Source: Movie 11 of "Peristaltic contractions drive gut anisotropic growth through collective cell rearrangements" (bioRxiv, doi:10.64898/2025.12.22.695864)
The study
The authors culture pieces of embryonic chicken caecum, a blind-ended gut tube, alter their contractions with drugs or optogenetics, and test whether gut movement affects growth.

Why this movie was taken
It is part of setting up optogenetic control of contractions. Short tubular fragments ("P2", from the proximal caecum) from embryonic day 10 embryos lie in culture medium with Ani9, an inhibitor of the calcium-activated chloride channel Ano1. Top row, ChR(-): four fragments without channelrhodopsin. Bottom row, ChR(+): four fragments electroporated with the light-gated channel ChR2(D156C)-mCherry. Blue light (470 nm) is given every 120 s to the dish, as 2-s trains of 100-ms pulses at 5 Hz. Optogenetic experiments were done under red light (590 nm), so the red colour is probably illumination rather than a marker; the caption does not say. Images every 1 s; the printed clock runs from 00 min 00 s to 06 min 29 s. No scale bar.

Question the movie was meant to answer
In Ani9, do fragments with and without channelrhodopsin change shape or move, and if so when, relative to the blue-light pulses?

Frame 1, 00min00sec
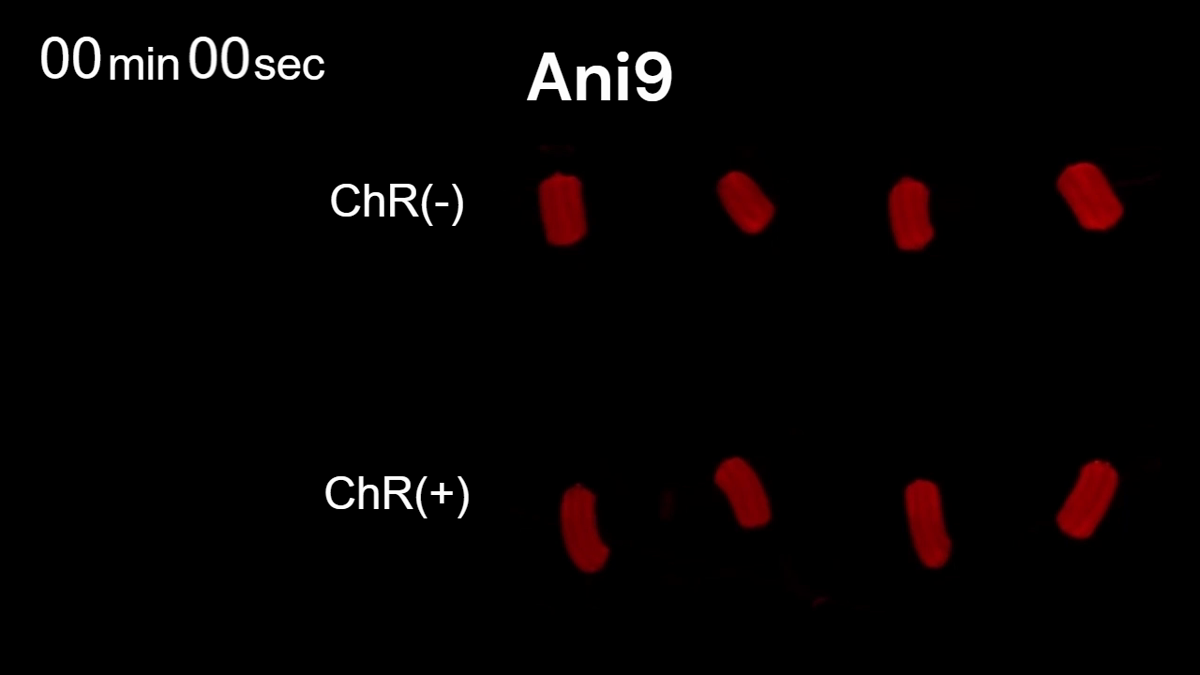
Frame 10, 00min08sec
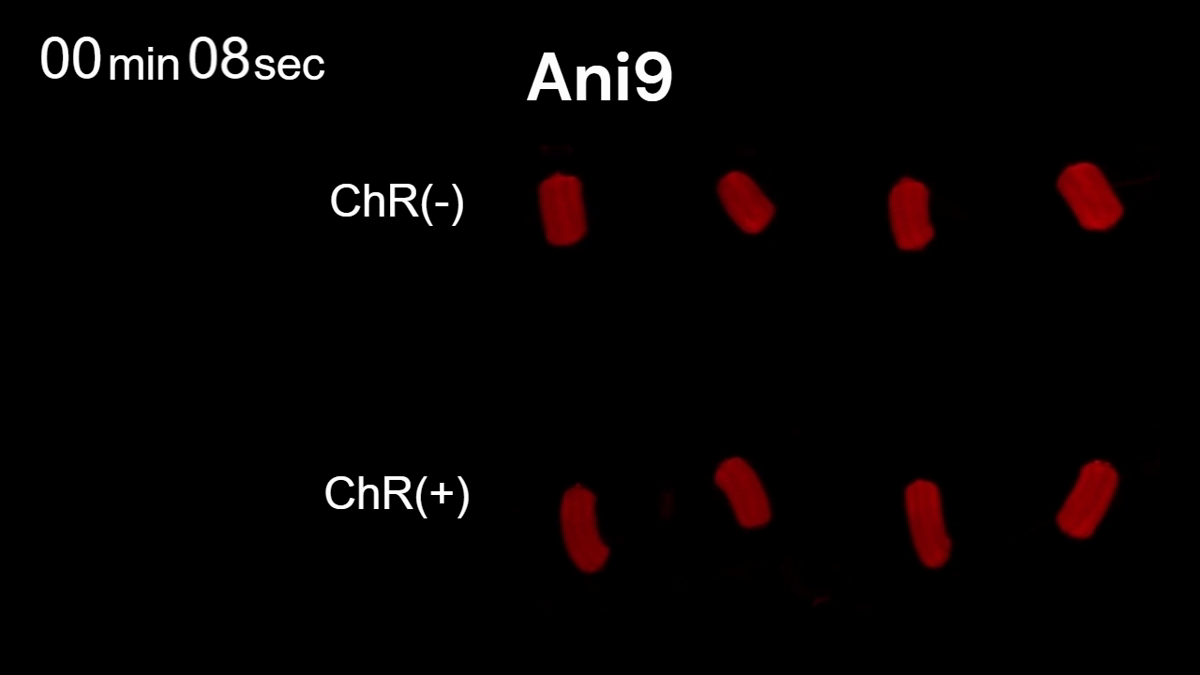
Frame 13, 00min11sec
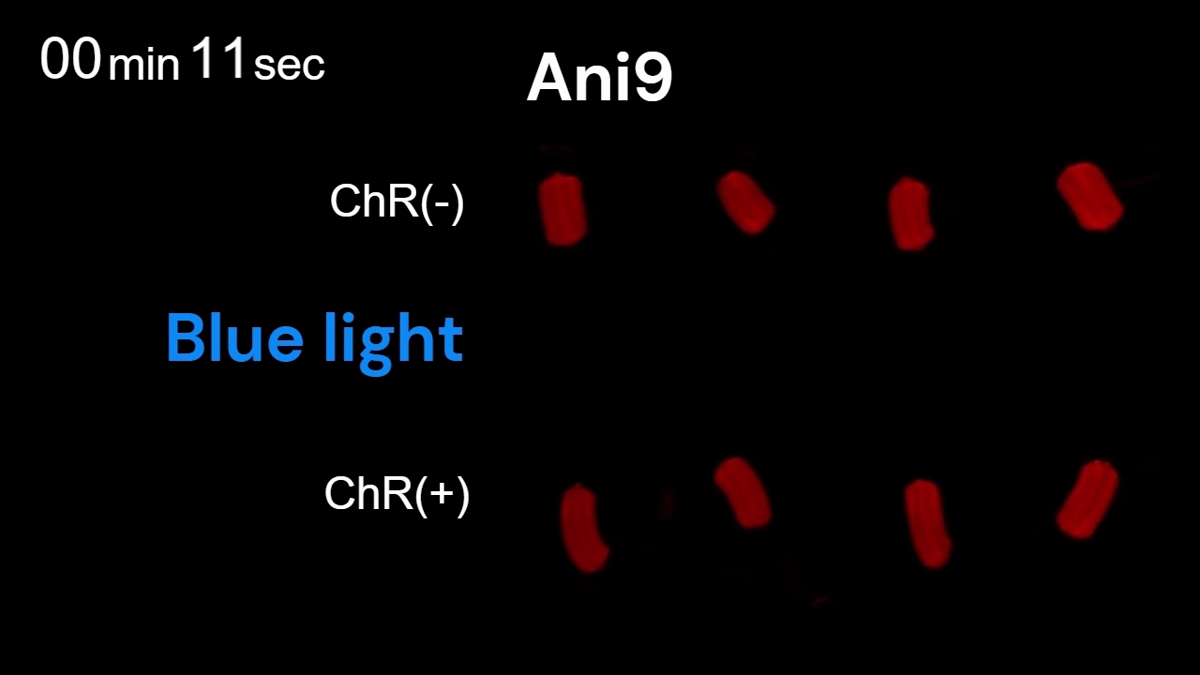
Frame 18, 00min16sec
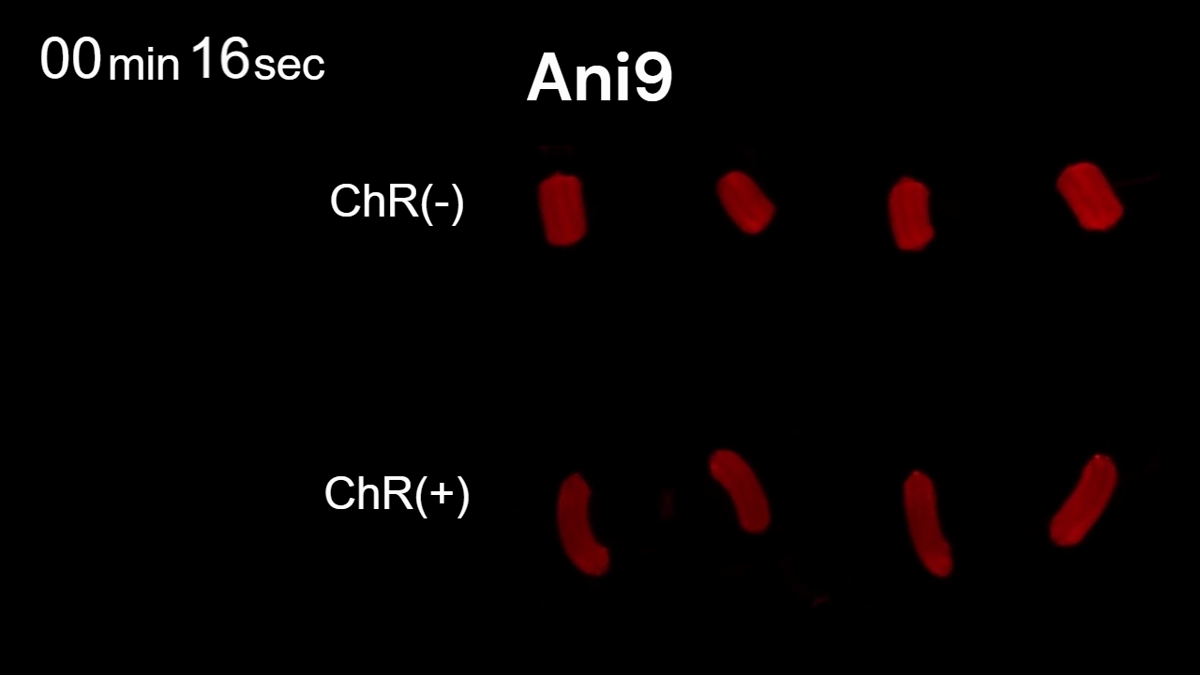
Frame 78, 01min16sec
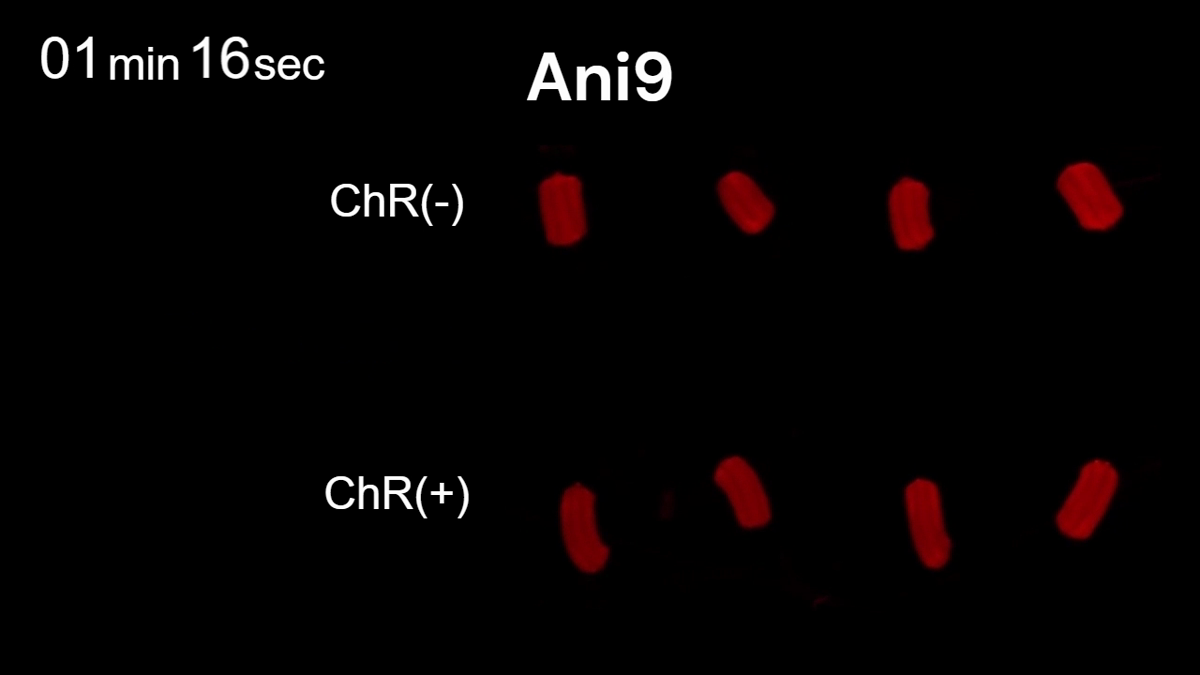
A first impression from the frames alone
Contraction makes the tube longer: each squeeze extends the gut axis by about a fifth. Frames: the tubes narrow and lengthen at the same time in every squeeze (about 17-23% longer and 10-14% narrower, from the earlier notes), with no travelling ring. Inference: circular muscle dominates, so each contraction repeatedly stretches the epithelium and mesenchyme lengthwise. That could be a mechanical link between motility and elongation growth, which is what the study is testing.

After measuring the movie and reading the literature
Each gut squeeze briefly lengthens the whole tube
In all 16 light-triggered contractions filmed (four pieces of embryonic chicken caecum, four pulses each), the piece became about 10% narrower and about a fifth to a quarter longer and then recoiled, an effect already described for other parts of the chick embryonic gut.

Three tests remain open. Tissue inside the Movie 11 tubes could not be tracked reliably, a round cross-section cannot be checked from one view, and no link to growth can be tested in six minutes.

The first reader's observation is correct. I outlined eight tubes in all 391 frames. In 16 of 16 events (four channelrhodopsin-positive tubes, four pulses) the tube lengthened 21-26% and narrowed 8-12%. In 0 of 16 did the negative tubes beside them change by more than 0.4%. Narrowing appears along nearly the whole tube within one frame; no travelling ring is seen at one-second sampling. Length times width squared stayed at 0.961-1.022 of rest. Half the excess disappears in 6-13 s, and all but 0.4% before the next pulse.

Dimming during contraction is real (11-19%) but does not explain it: the projected area rises and three thresholds agree. The serious rival is tissue pushed out of the cut ends, since two tubes show bright, bulging ends. In the larger Movies 8 and 9, surface texture in the middle of the tube stretched 14-17% in 6 of 6 light events, matching the outline. The tracker recovers a synthetic 15% stretch as 14% and reads about zero when only the ends are extended. The wall itself is therefore strained in those two tubes; for Movie 11 this is inferred.

Light and Ani9 are not needed. Spontaneous contractions lengthen and narrow fragments in 5 of 5 events of Movie 5 and 38 of 39 in the DMSO row of Movie 10. Nifedipine shows none, and Ani9 without channelrhodopsin only one 1.3% peak.

The interpretation is partly supported. Circular muscle is the likely driver, because the paper shows the outer layer is not longitudinally aligned at E10, but no muscle was removed. Stretch of the epithelium is inferred.

I opened all five figures. The paper plots contractions only as brightness and measures length only in relaxed tissue. It mentions cyclic strain in the Discussion, citing earlier work. The nearest paper I opened, PMC8206791, already states that circular contractions lengthen the embryonic chick intestine, measures 18% strain in duodenum and proposes that this drives anisotropic growth, crediting Khalipina et al. 2019, which I could not open.

What is left is a number in a new organ: an axial-to-transverse log ratio near 2 when the whole fragment contracts. The finding is real, robust and known in kind.

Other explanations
1) Tilt, roll or focus change: would not narrow the tube in proportion or stretch interior texture; 16 of 16 against 0 of 16. 0.01.
2) Threshold artefact from dimming: a dimmer tube should give a smaller mask, but area rises, and three relative thresholds agree. 0.01.
3) Tissue or contents pushed out at the cut ends without wall strain: two Movie 11 tubes show brighter, bulging ends, so a small share is possible. Against it as main cause: 6 of 6 Movie 8 and 9 events have interior strain equal to outline strain, and the tracker reads about zero for a synthetic ends-only extension. In Movie 11 itself the interior test failed for noise. 0.03.
4) Longitudinal muscle: should shorten the tube; outer layer not longitudinally aligned at E10. Under 0.01.
5) Swelling or fluid expulsion: apparent volume within 4%. 0.02 as main cause.
6) Direct light or heat effect: 0 of 16 in ChR(-) neighbours; spontaneous events in Movie 5 lengthen too.

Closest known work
Nearest opened: PMC8206791 (2021). States that spontaneous circular contractions lengthen the whole embryonic chick intestine by squeezing (Poisson effect) and proposes this drives anisotropic growth. Measured longitudinal strain 18 +/- 9% and transverse 28 +/- 5% in 16 contractions of 6 E14.5 duodenums, same qualitatively at E12, also mouse and a finite-element model. Same: sign, mechanism, size, growth proposal. Left as new: caecum, light-evoked contraction of nearly the whole fragment, and a strain ratio near 2 rather than 0.70 +/- 0.33.
PMC6833324 (Khalipina et al. 2019), NOT openable: probably the first report; known here only through its title, the 2021 paper's description and citation as source ref 11, so its overlap may be larger than stated.
PMC11903454 (passages): caecum fragment rhythm; no contraction-linked lengthening in passages read.
PMC10245550 (keyword read): optogenetic method; no such lengthening found.
PMC8664829 (search result only): gut-wall smooth muscle force drives elongation.

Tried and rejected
Results against, or without power:
- Interior tracking in Movie 11 failed: error about 6-7% in quiet windows, one contraction read -1.5%.
- Tracker thirds in Movies 8 and 9 drift up to 4% in quiet windows, so regional differences are not interpreted.
- Volume is off by up to -3.9% in Movie 11 and -4.5% in Movie 10 tube D1.
- One Movie 10 DMSO peak (0.4%) shows no narrowing; one Ani9 fragment shows a +1.3% peak.
- Movie 8 spontaneous contractions before light lengthen only 1.9-2.7%, far less than its light events (13-17%).
- At 30-s pulses lengthening declines in Movie 9 from 16 to 8%.
- Ratchet of rest length not seen (at most 0.4%), but growth expected per pulse (about 0.02%, from 24-h figures) is below noise.
- A check's first 'peak' in Movie 8 and its L-W correlation for Movie 9 come from title frames and are discarded.
- A check returned no output; its tests were rerun in checks.
- A wave crossing a fragment within about 1 s cannot be excluded.
Checked and rejected: tilt, dimming, threshold choice, saturation, duplicated frames.

